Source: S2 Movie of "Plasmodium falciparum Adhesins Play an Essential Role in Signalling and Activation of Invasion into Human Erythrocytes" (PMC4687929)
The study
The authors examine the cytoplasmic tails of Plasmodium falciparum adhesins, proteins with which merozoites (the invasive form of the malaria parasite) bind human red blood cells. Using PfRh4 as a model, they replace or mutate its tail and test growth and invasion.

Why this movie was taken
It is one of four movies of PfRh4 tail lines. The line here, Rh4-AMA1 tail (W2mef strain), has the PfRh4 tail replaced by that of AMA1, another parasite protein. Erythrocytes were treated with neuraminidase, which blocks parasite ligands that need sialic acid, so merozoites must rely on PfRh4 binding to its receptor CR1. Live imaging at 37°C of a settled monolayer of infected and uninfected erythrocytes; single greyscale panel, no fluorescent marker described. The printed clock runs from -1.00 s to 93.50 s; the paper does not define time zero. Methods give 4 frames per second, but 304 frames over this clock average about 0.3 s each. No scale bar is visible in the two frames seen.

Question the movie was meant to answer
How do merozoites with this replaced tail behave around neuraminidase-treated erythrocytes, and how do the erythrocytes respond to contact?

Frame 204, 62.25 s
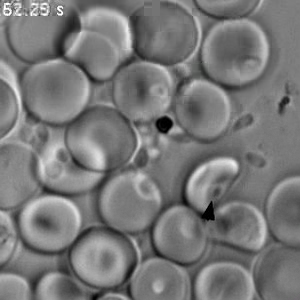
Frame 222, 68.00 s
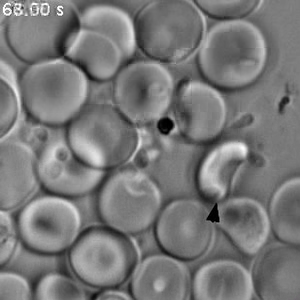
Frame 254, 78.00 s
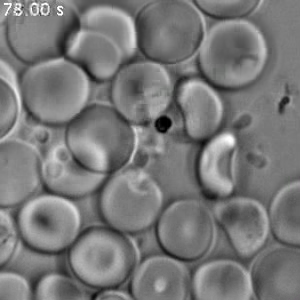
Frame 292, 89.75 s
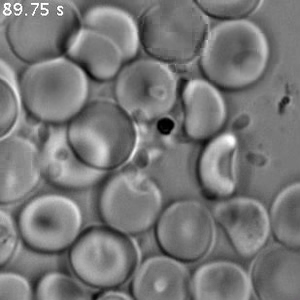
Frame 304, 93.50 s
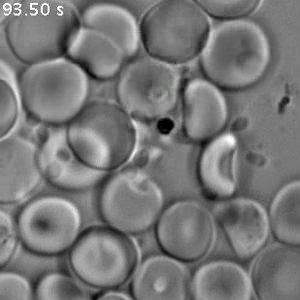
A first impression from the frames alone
An erythrocyte folds into a crescent and does not recoil for about 32 s. Seen: this host relaxed within seconds after earlier bends. Between 61.75 and 62 s it collapsed into a cup, then a crescent, and kept that profile to the end. A dark cap stays at its lower tip in the late close-ups, where the arrowheaded merozoite was last followed. Inference: a settled erythrocyte standing edge-on would be expected to fall flat, so something may anchor it, perhaps a merozoite held between the fold and the glass or a membrane locked in a second stable shape. The dark cap could also be edge contrast.

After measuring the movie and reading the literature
Cup-shaped red cell tips onto its edge
One red blood cell with a malaria parasite crawling on it tilts onto its side and stays there for about half a minute, most likely because it was already cup-shaped and is now seen edge-on; whether the parasite tipped it or holds it there is untested.

What cannot be tested comes first. There is one cell, one focal plane and no parasite label. No untouched cell was caught turning onto its edge (0 clean cases), so neither cause nor anchoring by the merozoite is shown.

The event is real, but 'folds and does not recoil' is probably the wrong description. The cell has an off-centre, curved dimple in frame 1, before contact. From frames 188-192, with the arrowed merozoite on the dimple, one side brightens and a rim line sweeps in; by 203-205 the outline is a crescent. This is a tilt over about 5 s, fastest at its end.

The geometry fits a bowl on edge: about 53-55 px across face-on, 55-58 px along the crescent's chord, and a pale line closing its mouth about 33 px from its back. Some deepening of the cup remains possible.

The crescent lasts about 32 s, to the end of the movie. It slides and rotates until about frame 240 and is fixed only for the last 19 s. It settles after its upper end meets a neighbour at about frame 222; it was already upright before that, so the neighbour explains at most the persistence.

The sister movies show that long edge-on views are ordinary. Before egress, with the schizont intact, two cells in S1 and one in S4 already stand on edge, and two in S3 are C-shaped. The upper S1 rod stays on edge about 19 s without a merozoite seen on it; the lower-left S3 cell keeps its shape about 91 s. One S1 cup cell turns into the same crescent for about 14 s and reopens; one S4 cell tilts for about 30 s. Both had merozoites nearby, which leaves a parasite role in the turning open.

The dark cap is partly right. The whole convex side has a dark fringe, but the tip carries a darker, notched, merozoite-sized lump, and the tracked merozoite had just reached that tip. Against this, the neighbour junction is equally dark and free merozoites are paler. I put the lump being the merozoite at about 70%. Its place on the outer side argues against a parasite pinched in a fold.

The paper describes weak deformation and draws detachment. Weiss 2015 (PMC4344246), the nearest paper opened, reports deformations lasting up to several seconds and extended contact. What is left as new is one edge-on cell with a probable retained merozoite.

Verdict: most likely an ordinary edge-on cup, possibly tipped by a merozoite; low interest. Z-stacks, and counts of edge turns with and without contact, would settle it.

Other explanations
(a) True fold locked in a second stable shape, about 10%. For: strong curve without recoil. Against: diameter kept, closing rim line, pre-existing cup. One focal plane cannot exclude it. (b) Merozoite clamped between fold and glass holding the curl, about 5%. For: merozoite in the dimple at 192-212. Against: it leaves the mouth by 219-222; the lump is on the outer side while the crescent persists. (c) Merozoite at the tip anchors the cell on edge, about 35% as a contributor, compatible with the main reading. For: lump at the tip to the end; both turning cells in S1 and S4 also had merozoites nearby. In S4 a bright merozoite-like body lies at the lower edge before and during the tilt, then is left behind while the cell stays tilted; in S1 a small unresolved dark spot sits by the upper tip at frames 158-170. Against: edge-on cells exist before egress. (d) Merozoite motion caused the tilt: plausible from timing, untested. (e) Cap is edge contrast only, about 30%. For: dark fringe, equally dark upper junction, paler free merozoites. Against: notch, lump, continuous track. (f) Drift, focus or compression artefact, under 3%.

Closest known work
Nearest opened: PMC4344246 (Weiss 2015, passages): same imaging approach and four-point scale; deformation lasts a fraction of a second to several seconds, in waves; NM contacts mostly score 1; heparin-treated merozoites keep contact for extended periods. Left over: one cell turned edge-on for 32 s with a merozoite probably at its tip; not described in the passages read. PMC7269671 (passages): simulated merozoite moves between rim and dimple and deforms the cell; cites 10-40 pN adhesion. Differs: simulation, no tipping of a settled cell in passages read. PMC13212327 (review, passages): motor-dependent gliding and pre-invasion deformation. PMC5333951 (passages): EBA-175 and deformability. Not opened, abstract only: PMC11449297, PMC8206130.

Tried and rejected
First mask clipped the crescent at row 150 and merged rim pieces; discarded and redone. Darkest-pixel test for the merozoite rejected: it picks the neighbour junction and printed arrowheads; replaced by contour profiles on arrow-free frames and cropped averages. My earlier wording that S1 and S4 turning cells lacked merozoites was checked and withdrawn: merozoites are nearby in both. Some S1 rods also received merozoite contact from frame 30 on, so only pre-contact intervals are used as controls. Fixed-crop correlation for the upper S1 rod falls to 0.64 by frame 49 because it shifts; images show it still edge-on. Searches found no paper on erythrocyte tipping by merozoites; abstracts rarely describe this, so that is weak evidence.

